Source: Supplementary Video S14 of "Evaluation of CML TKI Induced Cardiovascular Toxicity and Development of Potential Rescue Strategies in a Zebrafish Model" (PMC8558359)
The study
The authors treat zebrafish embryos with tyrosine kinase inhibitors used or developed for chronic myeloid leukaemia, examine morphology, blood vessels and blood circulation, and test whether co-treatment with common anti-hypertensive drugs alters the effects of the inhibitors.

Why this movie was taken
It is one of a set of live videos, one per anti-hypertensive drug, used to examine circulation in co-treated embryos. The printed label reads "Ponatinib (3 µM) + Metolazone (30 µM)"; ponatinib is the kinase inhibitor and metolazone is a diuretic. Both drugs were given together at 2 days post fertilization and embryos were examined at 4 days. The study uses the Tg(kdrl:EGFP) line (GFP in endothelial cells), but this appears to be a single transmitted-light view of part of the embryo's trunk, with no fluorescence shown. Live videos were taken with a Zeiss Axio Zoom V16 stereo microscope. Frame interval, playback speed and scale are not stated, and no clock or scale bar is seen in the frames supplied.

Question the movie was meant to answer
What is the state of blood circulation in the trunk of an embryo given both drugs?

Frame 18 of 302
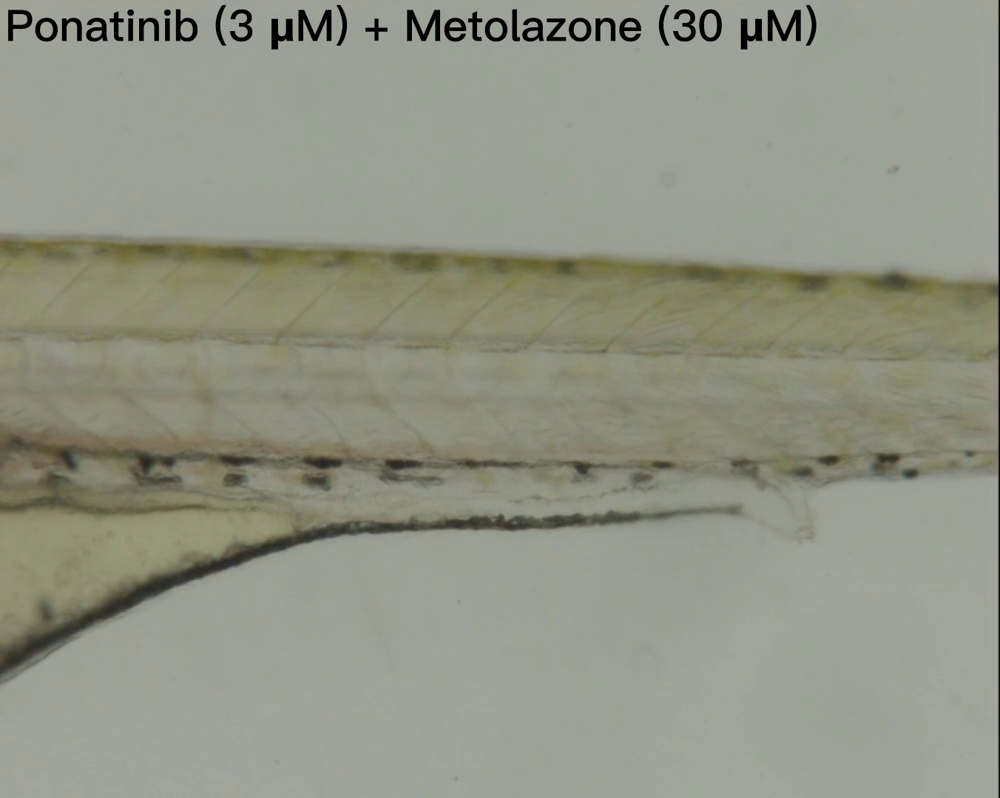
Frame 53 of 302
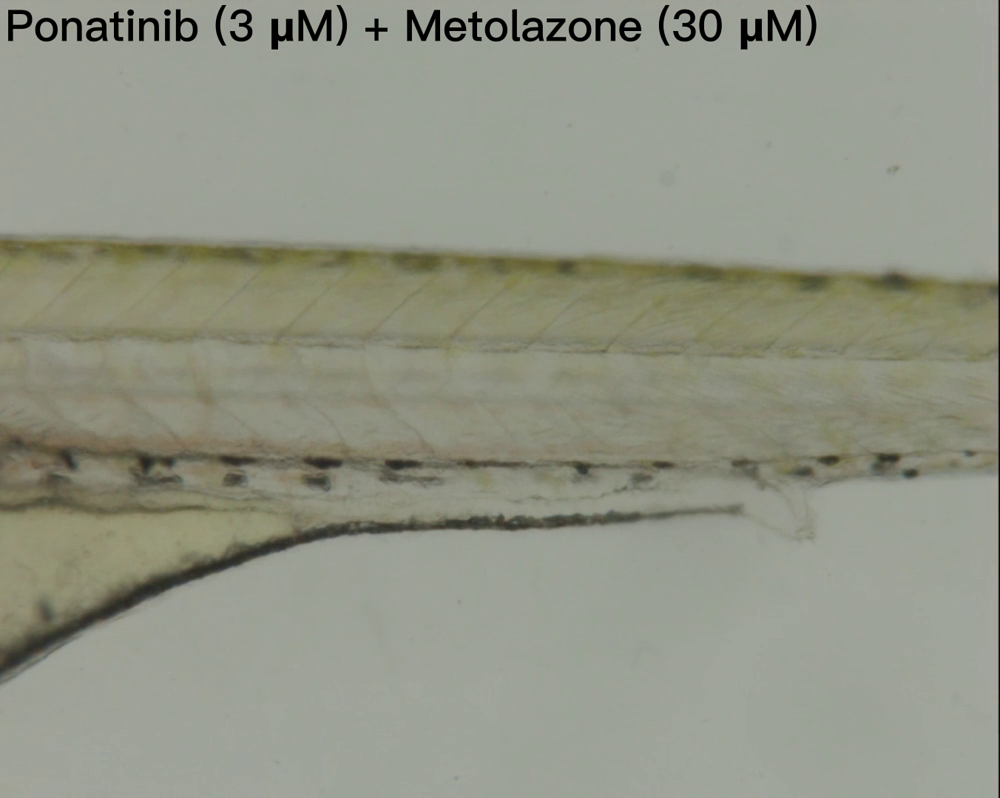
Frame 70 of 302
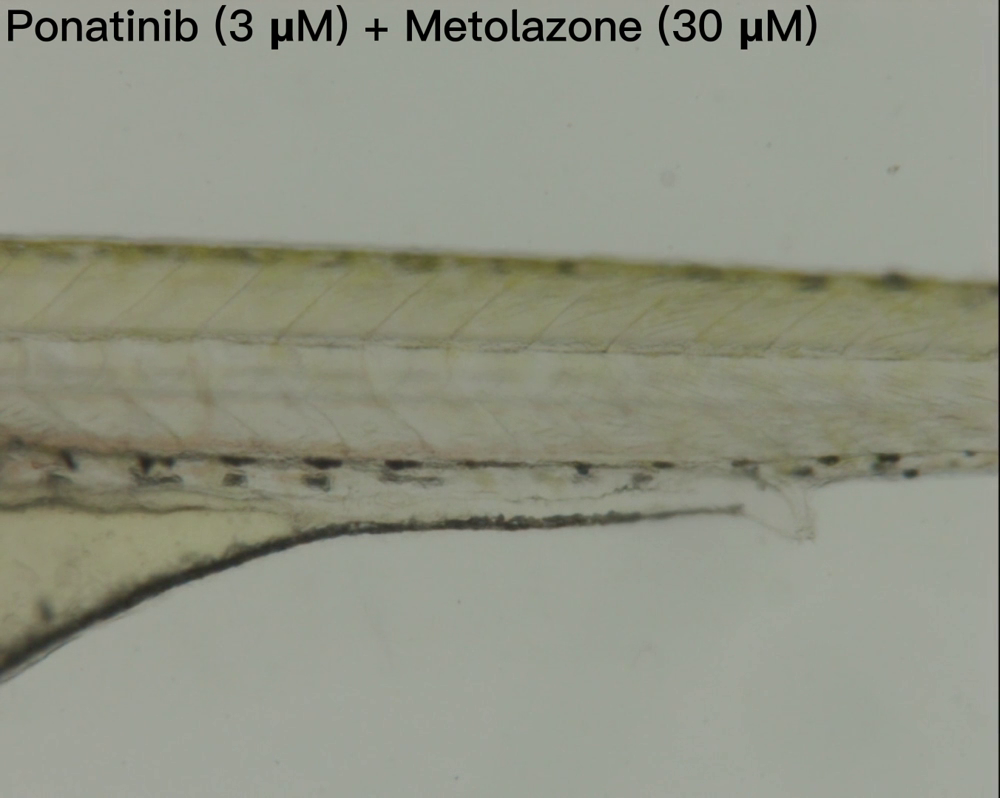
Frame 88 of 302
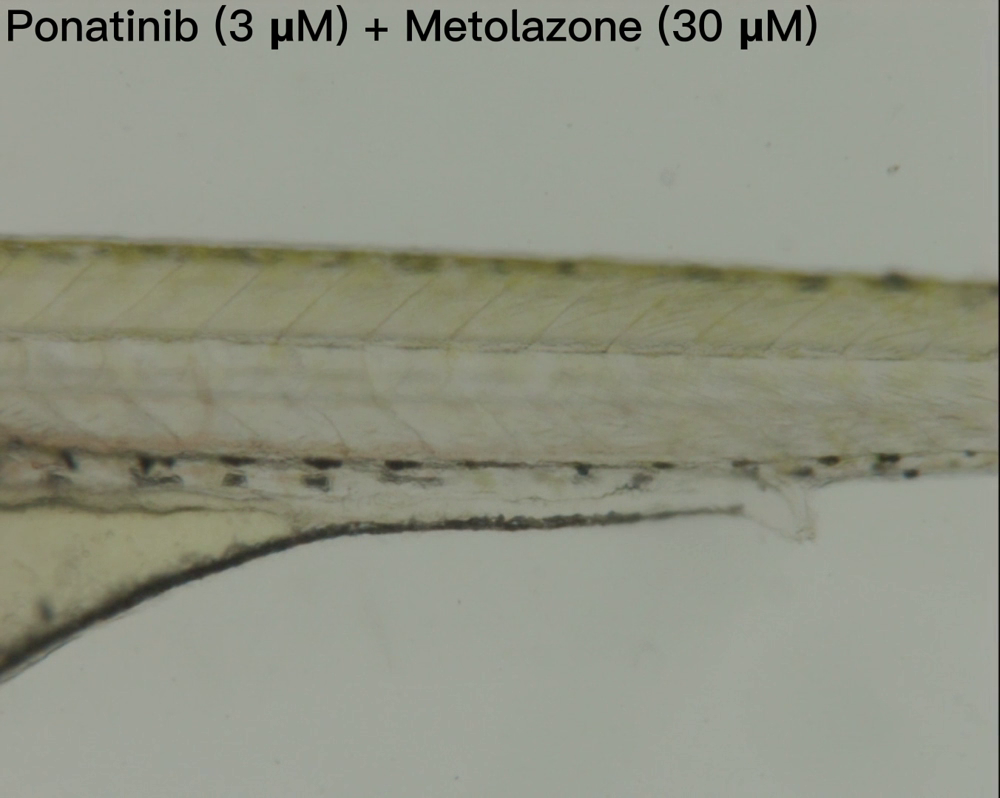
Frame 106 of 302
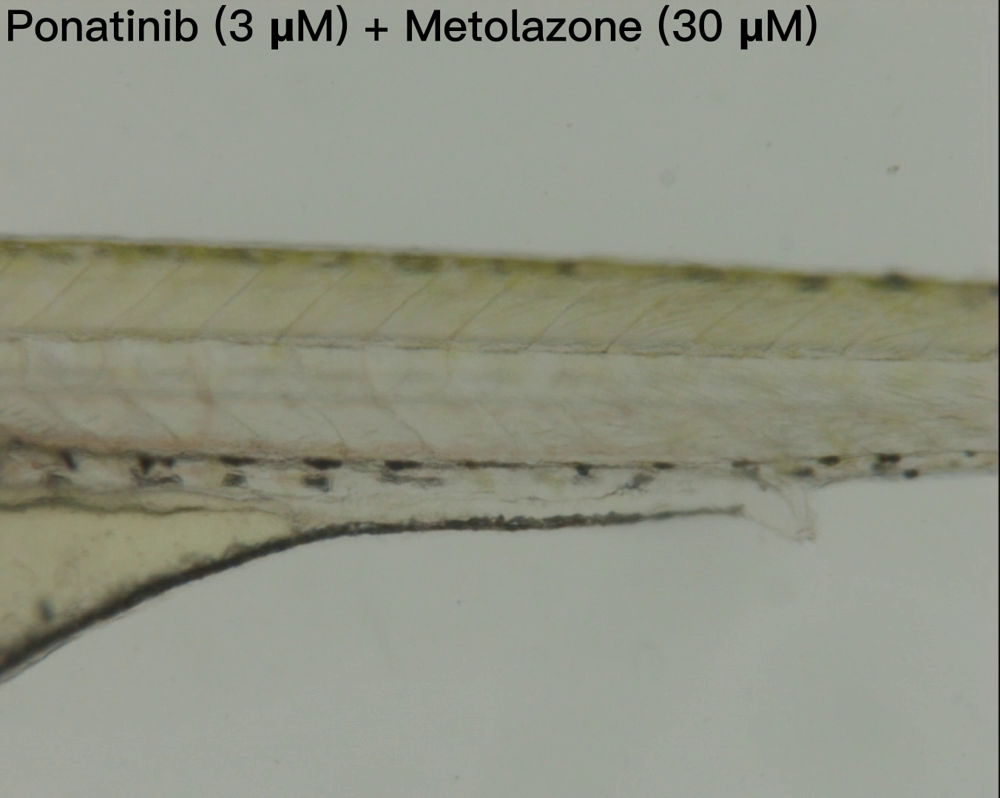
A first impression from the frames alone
Venous red cells creep headward as a packed, pulse-free column, not quite stalled. Seen: recognisable clumps keep their order and spacing and move about half a muscle segment toward the head over the movie, with no visible pulse or reversal. At normal viewing speed this looks like full stasis. Established: venous return is normally headward and much faster. Inference: a very small residual pressure difference persists. Either a feeble heart drives it, or blood drains passively from distended vessels after pumping has failed. The second would be arrest with run-off rather than slow circulation, and the trunk view cannot separate the two.

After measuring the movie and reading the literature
Blood creeps headward in a seemingly stalled vein
In one zebrafish embryo given ponatinib and metolazone, blood in the main trunk vein looks stopped but its red-cell clumps creep headward, about 70-100 times slower per frame than in an untreated embryo, and only at the head end of the view.

An embryo given ponatinib and metolazone looks, at viewing speed, as if trunk blood has stopped. At the head end of the view it has not. Of 65 long texture tracks there, 45 move headward; further tailward 3 of 40 do and 33 are fixed (row bands overlap, so these are not 65 separate clumps). Prior-free tracking gives 0.12-0.17 px/frame and 33-44 px in total, a third to a half of a muscle segment, against 0.02 px/frame tailward. The untreated embryo's vein runs the same way at 12 px/frame, its aorta the other way. The observation is confirmed, in one embryo.

The creep never reverses, but it is uneven: it slows around frames 100-125 and 190, recovers, and nearly stops at the head end after frame 275 while the rear goes on. 'Pulse-free' is only as good as the test: nothing at heartbeat rates was found, but compression could hide a weak pulse.

The cause is untested. The heart is out of view, so feeble pumping and passive run-off cannot be separated directly. I favour weak residual perfusion at about 50%, because speed recovers after slow spells; overall slowing and the lack of a pulse speak against it, and run-off keeps about 25%. Gut motion correlates only weakly with speed.

The movement ends near x 205-225, where a faint reddish vertical track meets the vein. It is tempting to say that vessel feeds the column. The support is thin: probably two distinct clumps first appear there, no cell was seen moving inside the vessel, its colour does not change, and the column might simply leave focus at that point. Nor did I show that the fixed texture behind it is blood.

It was not seen in 4 of 4 other treated movies, but only ponatinib alone passed the sensitivity check. Nothing here can be assigned to metolazone.

The paper reports defective circulation in words, and Fig 4A shows a thin aorta in 28/30; it plots no flow. The other figures do not show flow. The nearest opened work reports ponatinib slowing and then stopping zebrafish flow. Slowing is therefore known; what is left is a number for how slow 'stopped' can be, and where. That is a modest addition: embryos scored by eye as without circulation may still creep at about 1% of control speed. Heart and trunk filmed together for minutes, in several embryos per treatment, would settle the cause.

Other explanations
(1) Passive run-off after pumping failed, about 25%. For: no pulse found, partial slowing, head-end near-stop. Against: speed recovers twice and the last part of the rear column still moves. Not excluded. (2) Movement driven or modulated by gut or body tension, about 15%. For: gut wall shifts about 7 px, speed irregular. Against: correlations weak and inconsistent, -0.48 to +0.41, one-directional motion. (3) Aorta flowing backward, about 4%: position fits the DMSO vein; DMSO aorta lies about 45 px more dorsal. (4) Drift, focus, codec, about 4%: adjacent tissue stays put; codec skipping does make motion jerky. (5) Aliased fast flow, about 2%: clumps followed for 95-210 frames. The boundary itself has a rival: the moving column may leave focus or be hidden at x 205 instead of ending there; not tested.

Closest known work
Nearest opened: PMC9570146 (passages): ponatinib lowers zebrafish blood velocity from 1 ppm, flow stops at 2 ppm, altered oscillation. Same: drug and slowing towards arrest. Different: no metolazone, and the passages read describe no slow packed venous creep. PMC8558359 (source, passages opened): same treatment, flow described only in words. PMC6112840 (opened by word search): anti-angiogenic effect of ponatinib; no relevant flow passage returned. Listing only: PMC12317113 (ponatinib thrombosis, lowered flow velocity), PMC8594921 (red-cell clots in caudal vein plexus). Left as new: a measured creep of about 1% of control speed and its local extent, in one embryo.

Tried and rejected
Template tracker (-48 px) was biased to its seed and is not used for distance (18, 25). Motion-map hits in the amlodipine movie lie on gut or yolk (17). Gut-driven motion: weak correlation (25). Side-vessel motion and redness: nothing resolved (10, 35). Implant test did not validate amlodipine and macitentan negatives (30). Added on review: narrow-window profile (38, partly failed) and track counts (39), which cut my evidence for feeding at the boundary from 'fresh clumps' to about two.

